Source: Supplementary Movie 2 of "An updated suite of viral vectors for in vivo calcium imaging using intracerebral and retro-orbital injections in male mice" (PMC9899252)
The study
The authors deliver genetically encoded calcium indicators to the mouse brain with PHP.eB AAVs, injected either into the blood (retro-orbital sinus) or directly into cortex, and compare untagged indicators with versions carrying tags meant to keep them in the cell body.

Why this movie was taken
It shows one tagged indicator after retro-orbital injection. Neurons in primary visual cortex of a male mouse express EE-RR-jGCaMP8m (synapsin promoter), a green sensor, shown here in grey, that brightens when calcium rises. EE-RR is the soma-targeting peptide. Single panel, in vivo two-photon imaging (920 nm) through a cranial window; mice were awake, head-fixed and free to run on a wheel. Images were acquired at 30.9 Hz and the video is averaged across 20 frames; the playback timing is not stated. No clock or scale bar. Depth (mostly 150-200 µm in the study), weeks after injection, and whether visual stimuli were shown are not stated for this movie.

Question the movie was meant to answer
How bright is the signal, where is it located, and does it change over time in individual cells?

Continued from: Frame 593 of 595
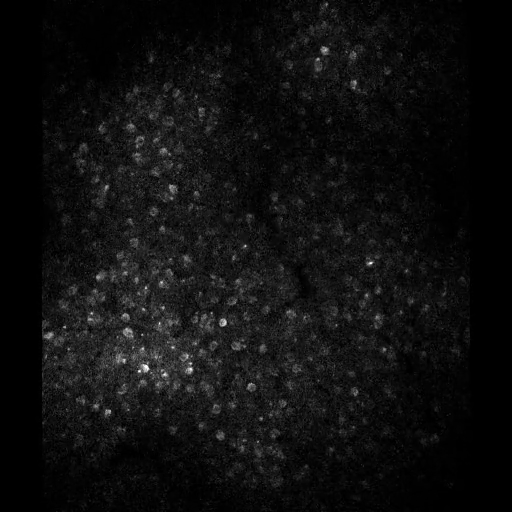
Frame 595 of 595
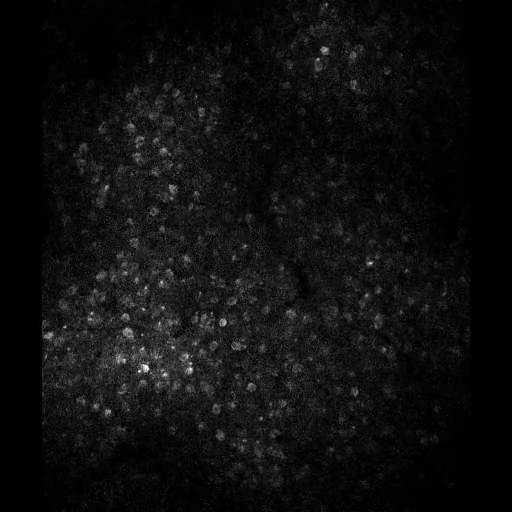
Neurons here are clearing calcium at the tail of the last joint rise, with no clear new burst in the final two steps. The cell that flared to the right of the lower-left ring dims a little further but keeps its dark nucleus. A soma below and to its right falls back toward its resting level, and one in the upper-right group fades step by step while the pair above it stays brighter. These had brightened at about the same time, so their shared fading probably marks the end of one episode rather than quiet across the whole population. Their outlines hold, which favours clearance, though the field also dims by about 2% and these averaged frames overlap in time.

The lower-left ring and the brightest compact cell barely change. Without a separate marker of expression, high sensor content in the compact cell remains a guess. Signal still comes mainly from cell bodies, with some puncta and haze between them, so EE-RR confinement looks strong but incomplete.

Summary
Neurons in visual cortex admit calcium through voltage-gated channels when they fire. The calcium binds jGCaMP8m and brightens it, then pumps and buffers clear it. EE-RR should hold the sensor near the soma. Each frame seems to overlap its neighbours by averaging over about seven movie frames. If that equals the stated 20 acquired frames (0.65 s), the movie lasts about a minute; I therefore give frame numbers.

At frame 1 most somata glow weakly and a few are bright. The largest event comes between frames 28 and 42: about 155 of some 500 detectable cell bodies brighten, about ten dim, and the haze rises by roughly 20%. By frame 91 cells fire singly, the lower-left ringed neuron and an upper-right cell among them. Smaller joint rises follow near frames 105, 170, 217, 241, 297, 328, 395, 422, 447, 477, 537 and 590, separated by brief, staggered bursts. Most isolated flashes last 8-10 frames, close to the averaging span, so the underlying bursts may be shorter. Depth shifts may add to weak changes, especially early, but nothing here shows that they drive the large ones.

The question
The movie largely answers this. Signal sits mainly in cell bodies, often as cytoplasmic rings around darker nuclei, with some processes, puncta and haze (frames 1, 217, 413). It clearly changes over time in individual cells: the mid-left neuron is a weak ring at frame 1, bright at 217, flares three times between frames 345 and 391, and is a modest ring at 413; the lower-left ring flares near 33, 83 and 176. The strongest transients raise a soma's displayed brightness about two- to threefold, but the display is not calibrated and some peaks saturate, so absolute brightness and true fractional change cannot be given. A companion recording of untagged jGCaMP8m shows more diffuse haze around its somata, as soma targeting predicts, but field and magnification differ, so it does not measure how much EE-RR helps. No electrical recording links these transients to spikes.

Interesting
First, cells that lit up in the early broad event, including two compact bodies in the upper dense region and a ringed soma toward the vessel-like gap, light up together again near frames 328 and 477, far more often than chance overlap would give. Another scattered set, with the mid-left, far-left and upper-right neurons, repeats near 172, 217, 241 and 297. Shared visual, running or arousal input is my guess, with moderate confidence: ringed members brighten in place and the gap does not sharpen, but a recurring small depth shift could add the smallest bodies. Recording running and stimuli alongside a red structural channel would test it.

Second, the brightest compact cell below the lower-left ring is bright throughout, yet it is not silent. It brightened and saturated with the early broad event, then dimmed near frame 115 and slowly regained a higher glow. Later bursts could be hidden by saturation. It could hold excess sensor or sustained calcium; in other work, neurons with GCaMP-filled nuclei responded poorly and showed abnormal calcium activity (PMC9699699). The cause here is a guess. A calcium-insensitive marker and later histology could separate these.

Third, strongly active somata showed short processes (frames 111, 217), so some sensor probably remains in proximal dendrites. I am fairly confident of the processes, less so of their identity or of the puncta between somata. Sparse labelling with a dendritic fill, in matched fields with untagged jGCaMP8m, would measure how far sensor escapes.

